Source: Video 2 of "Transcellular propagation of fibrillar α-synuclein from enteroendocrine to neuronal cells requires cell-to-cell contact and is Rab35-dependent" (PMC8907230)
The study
The authors make pre-formed fibrils (PFFs) from recombinant human α-synuclein, a protein that aggregates in Parkinson's disease, add them to cultured STC-1 (enteroendocrine) and SH-SY5Y (neuronal) cells, and study how the cells handle them.

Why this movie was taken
It is one of a pair, one per cell line, following the cell membrane live around stimulation with 1 µM PFFs. By file order and caption number this one is SH-SY5Y; no label in the frames confirms it. The green signal is FM1-43 (4 µM), kept in the bath throughout. The dye is much brighter when bound to membrane than in water, so it stains the cell surface; membrane taken into the cell carries dye with it. Single-channel confocal view, 63x objective. The supplement says z-stacks every 30 s for 5,500 s, but the file has only 27 frames, so real time per frame is unsure. No clock or scale bar; the moment of PFF addition is not marked.

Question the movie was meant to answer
Does the distribution or brightness of the membrane dye change in these cells when PFFs are applied, and if so, where and when?

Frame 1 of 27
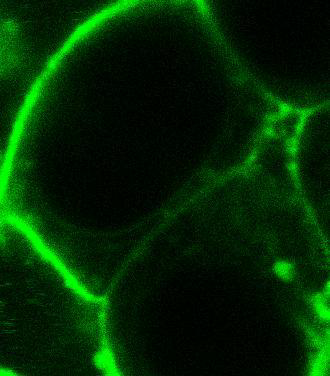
These are tightly packed cultured cells, probably SH-SY5Y, each bounded by a plasma membrane that constantly exchanges material with the interior: endocytosis pinches off vesicles, and recycling and exocytosis return membrane to the surface. FM1-43 enters the outer leaflet but crosses the bilayer poorly, so dye inside a cell mostly marks membrane that was once at the surface. In other work, α-synuclein fibrils bind cell-surface lipids and proteoglycans and are taken up by endocytosis. The experiment asks whether adding them changes this traffic or the membrane itself.

At this point the dye is mainly at the cell borders, and the interiors are largely unstained, as expected for intact cells early in labelling. The large dark areas are probably nuclei, surrounded by cytoplasm with only a faint haze. Staining is uneven: the upper cell's outer border is strong, while its contact with the cell below is weak, perhaps because dye reaches that cleft poorly or the membrane lies oblique to the optical section. Where several cells meet, the membrane forms small loops, possibly folds or fine processes. The lower cell already has a compact stained body near its edge, either an endosome or a surface fold cut in section. Some uptake may therefore precede the fibrils, though their addition is unmarked.

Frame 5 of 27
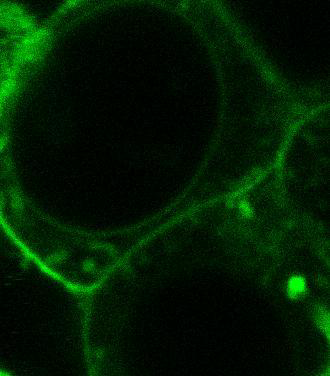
Dye-bearing membrane is accumulating inside the cells, most likely through continuing endocytosis. Small rounded and curved profiles become clearer in the upper cell's lower corner, and beaded bodies gather on both sides of its contact with the lower cell. The lower cell's compact body stays distinct and brightens, which favours an endosome over a surface fold.

A thin ring also sharpens around the upper cell's dark centre, supporting its identity as a nucleus. This is probably nuclear envelope or adjacent ER, which ordinary endocytosis does not readily label; some dye may be crossing the plasma membrane through permeable channels or a weakened bilayer, and a focus shift could also reveal the ring.

The outer border dims steadily while the internal body brightens, so uniform bleaching cannot explain both, though focus drift or cell movement could contribute. The cells also shift, and the looped gap at their junction closes into a direct contact. With fibril addition unmarked, none of this can yet be attributed to PFFs.

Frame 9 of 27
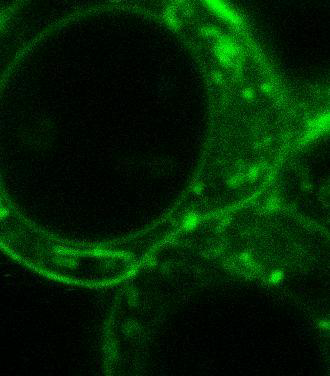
The upper cell is building up an internal pool of once-surface membrane, most likely because endocytosis is outpacing recycling. Single dye-bearing bodies appear first in the cytoplasm between its nucleus and outer border, then become numerous by frame 9, when a larger cluster also lies near that border. These are probably endosomes, changing position between frames as they traffic and perhaps fuse. Beneath the nucleus, a curved profile becomes a brighter, straight sheet or tubule, either a tubular endosome or a membrane fold.

The cytoplasmic haze and nuclear ring also strengthen, mostly over the last two frames, when signal beside the nucleus nearly doubles. This fits dye reaching ER and nuclear envelope, though crowded small vesicles and a shifting focal plane could contribute.

In the lower cell, the large compact body drifts away and is replaced in view by smaller ones, so its loss need not mean exocytosis. The upper cell's lower outer border keeps dimming overall, to about half its frame 1 brightness, but it stays continuous; net membrane retrieval, bleaching or a changing plane could each explain that. Fibril-driven uptake is possible, but continuous dye exposure alone would also fill endosomes.

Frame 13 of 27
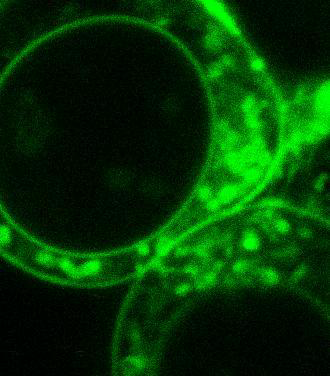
The upper cell keeps loading its internal membranes. Its nuclear ring rises steadily, by about 60% from frame 10 to 13, and the cytoplasm nearest the third cell also gains gradually, so dye is probably reaching ER and nuclear envelope by a non-endocytic route, through channels or a leakier plasma membrane, in addition to endocytosis. Dye that leaks in could label mitochondria as well, so not every body need be an endosome.

A sharper change is local: at frames 12 and 13 scattered bodies give way to a dense cluster between the nucleus and the contact with the lower cell. Endosomes gathering in a recycling or late-endosomal region, or organelles moving into the plane, explain this better than sudden loading of the whole cell. The straight profile beneath the nucleus is replaced by plump, linked bodies, which favours an organelle over a surface fold.

The lower cell's rounded bodies become more distinct, but its cytoplasm as a whole holds level from frame 10 to 13, so its barrier still appears intact. The upper cell's lower outer border changes little, arguing against a simple gain increase, though refocusing could contribute. Both nuclear interiors stay dark. PFF timing remains unmarked.

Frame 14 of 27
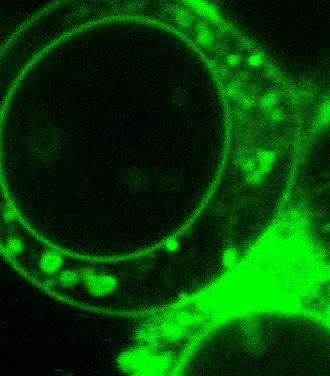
The lower cell has probably lost its barrier to the dye. Within one frame, the cytoplasm between its nucleus and the upper cell goes from separate stained bodies to a saturated mass, about three times brighter, with no overall rise beforehand. Endocytosis adds dye vesicle by vesicle and is unlikely to fill cytoplasm this abruptly; in damaged endothelial cells FM1-43 likewise floods in and stains internal membranes (PMC12338662). Its nuclear border brightens strongly, a faint haze and streak appear over the nucleus, and its smooth free edge gives way to a lumpy one, perhaps blebbing.

The upper cell's barrier largely holds: its cytoplasm is mostly dark between organelles, its nuclear ring only continues its gradual rise, and the surroundings stay black, so a general gain increase is excluded. Its dense cluster disperses into scattered bodies. Its cytoplasm beneath the nucleus becomes about two-thirds wider while the nucleus hardly enlarges, pressing or drifting toward the lower cell. That could be swelling or a new focal plane. Because the whole field rearranges more here than between any other two frames, refocusing or a longer pause could make the flooding look more sudden than it was. PFF damage is possible, but unproven.

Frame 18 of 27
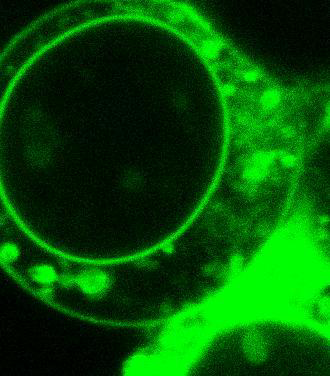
The lower cell stays flooded with dye. The remaining gap beside its nucleus and its arm of discrete bodies largely fill by frame 15, and nothing reverses afterward, so a brief focus shift is now less likely than lasting barrier loss. Saturation hides any further rise there. Unstained pockets remain, perhaps vacuoles or swollen organelles. The streak in its nucleus becomes a clearer oval; it is probably a nucleolus, whose RNA can bind cationic dyes, or an infolding of the nuclear envelope.

The upper cell follows more slowly. Its nuclear ring brightens steadily and now outshines much of the plasma membrane, while haze spreads between its organelles. That pattern suggests dye leaking to ER and nuclear envelope in addition to endocytosis. Faint patches holding their places in its nucleus are probably nucleoli. Some rounded bodies below it have paler centres, as endosomes or lysosomes with stained limiting membranes would. Its cytoplasm widens slightly, from mild swelling or drift. A PFF effect remains unproven.

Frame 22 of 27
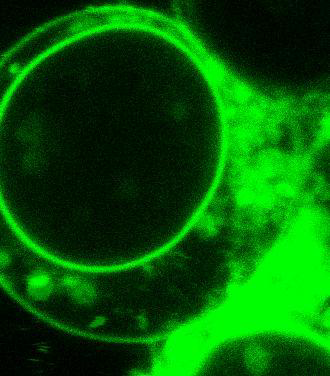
The upper cell's internal membranes are now taking up dye broadly, probably because its plasma membrane is becoming leakier, as the lower cell's did earlier. Between its nucleus and the right-hand contacts, separate bodies merge over successive frames into a nearly continuous stained network, most strongly in frames 21 and 22. The nuclear ring, already bright, gains only slightly and does not thicken, so the main change is now in the cytoplasm. This fits dye spreading through ER and other organelles after the envelope had nearly filled, though the ring is close to the display limit. Crowding endosomes or a denser focal plane could add to the network.

The filling is gradual and uneven, unlike the lower cell's abrupt flooding. Cytoplasm beneath the nucleus stays mostly dark and widens a little more, perhaps because it holds few membranes, since unbound dye barely fluoresces. The rounded bodies there dim, through refocusing or dye loss, so gain has not simply risen. The nucleus neither swells clearly nor fills, and its faint nucleolar patches do not brighten. Fibrils could be permeabilizing the membrane, but prolonged dye or light exposure could too.

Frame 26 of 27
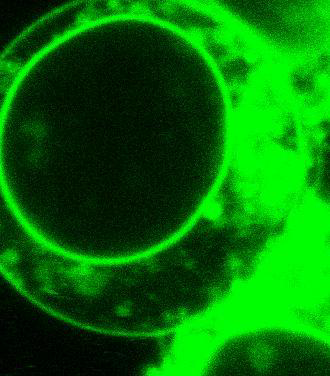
The upper cell's internal membranes keep loading with dye, probably because its plasma membrane is still becoming leakier. The network beside its nucleus gains a little in frame 23, becomes much denser at frame 24, then fills to near saturation by frame 26. The nuclear ring thickens slightly, and a small body on its lower right edge brightens, as ER or an attached endosome might. The plasma membrane along the cell's outer left and lower edge changes far less, so gain alone does not explain this.

The field shifts between frames 23 and 24, so some differences reflect a new plane. An unstained pocket near the right-hand border is already present in frame 23; others, beside the nucleus, come into view at frame 24 and persist, perhaps vacuoles or swollen organelles. The cytoplasm above the nucleus also looks wider, but the nucleus and the cytoplasm below it do not widen.

A third cell, beyond the upper right border, probably begins admitting dye at frame 24. Its dark rounded area, probably a nucleus with a faint nucleolar patch, was unstained through frame 23; haze there then about doubles with each frame. The shift could start this, but the rise continues while the view is steady. No organelles are resolved, so the light may come from dye-filled cytoplasm just out of plane. Widespread permeabilization fits PFF damage, but also dye or light toxicity.

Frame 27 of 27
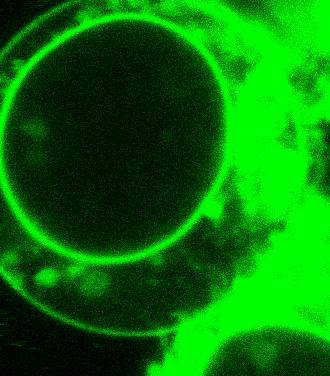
The third cell, beyond the upper cell's upper right border, is probably still admitting dye to its internal membranes. The haze that has built up there since frame 24 now comes close to saturation, and the intervening border blurs. The steady build-up fits progressive loading better than one jump of focus, although out-of-focus light may still contribute.

The upper cell's membrane network is already too saturated to show further loading, and its nuclear ring changes little. Beneath the nucleus, a compact body and a rounded one come back into focus where they lay in frame 24, while another body near the plasma membrane disappears. They are long-lived organelles, probably endosomes or lysosomes, shifting through the plane rather than newly formed; neither fusion nor exocytosis is visible. The surrounding cytoplasm stays dark and the outer membrane stays continuous, so there is no sign of gross rupture here.

Over the movie, dye moves from surface to interior at different times in different cells, suggesting that each loses its barrier separately. Without marked PFF addition or an untreated control, fibrils cannot be separated from dye or light toxicity.

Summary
Living cells cycle plasma membrane inward by endocytosis and back by recycling, while an intact bilayer keeps FM1-43 off internal membranes. Frame 1 shows this state: dye mainly at cell borders, faint interiors and a few compact bodies. Through frames 5-13, both central cells show dye-bearing bodies, probably endosomes, and a nuclear ring emerges in the upper cell. The lower cell's overall signal is level from frame 10 to 13; at frame 14 its cytoplasm abruptly saturates and never recovers, probably because its plasma membrane became highly permeable and dye reached most internal membranes. The upper cell loads gradually: its nuclear ring strengthens from about frame 7 and is near its limit by frames 19-20, its organelles merge into a stained network by frames 21-22, and this nearly saturates by frames 24-26. A third neighbour probably follows from frame 24. If the frames evenly span 5,500 s, which is uncertain, they are about 210 s apart and frame 14 falls near 2,750 s. The field shifts at frames 14 and 24, so focus contributes to some changes.

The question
The movie answers this partly. The dye's distribution and brightness clearly change: it moves from cell borders (frame 1) to scattered internal bodies (frames 5-13), then broadly through cytoplasmic membranes and the nuclear envelope. The change is abrupt in the lower cell (frame 14), gradual in the upper cell (mostly frames 9-26), and probably begins in a third at frame 24. The upper cell's outer membrane and its cytoplasm below the nucleus change much less, so gain alone cannot explain it. Whether PFFs cause the change is not answered. Their addition is unmarked; the caption says stimulation came before imaging, which would leave no baseline. The companion STC-1 movie also ends with heavily stained cytoplasm, but it too received PFFs and is no control. Prolonged dye or light exposure could also permeabilize membranes. In other work, 48 h with 1-10 µM PFFs roughened SH-SY5Y membranes without significant leakage of a cytosolic enzyme (PMC9782390), so rapid permeabilization by fibrils should not be assumed. Vesicle budding, named in the caption, cannot be followed as a discrete event here.

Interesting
Touching cells load at different times. This could mean each fails at its own threshold, or that damage spreads between neighbours. I am fairly confident of the asynchrony, but three cells cannot show spread. Track many cells with an impermeant DNA dye and labelled PFFs, with and without fibrils.

The upper cell's nuclear ring rises alongside its cytoplasm until about frame 12, then nears its final level earlier (frames 15-20). Small amounts of dye may be reaching ER through channels or minor bilayer defects, making the ring a sensitive sign of leak. Confidence is low to moderate, because both signals approach the display limit. FM1-43 can pass through some cation channels (PMC1779769). Test with an ER marker, an endocytosis inhibitor and channel blockers.

The dark cytoplasm beneath the upper nucleus widens by about two-thirds in a single step at frame 14, as the lower cell floods, and reaches about twice its frame 9 width by frame 22, while the nucleus grows only about 4%. Swelling into space yielded by the failing neighbour, loss of adhesion or a growing organelle-poor bulge could explain this. Confidence is low, because the focal plane may have changed. Measure volume in z-stacks with a cytosolic marker, and repeat with osmotic protection.

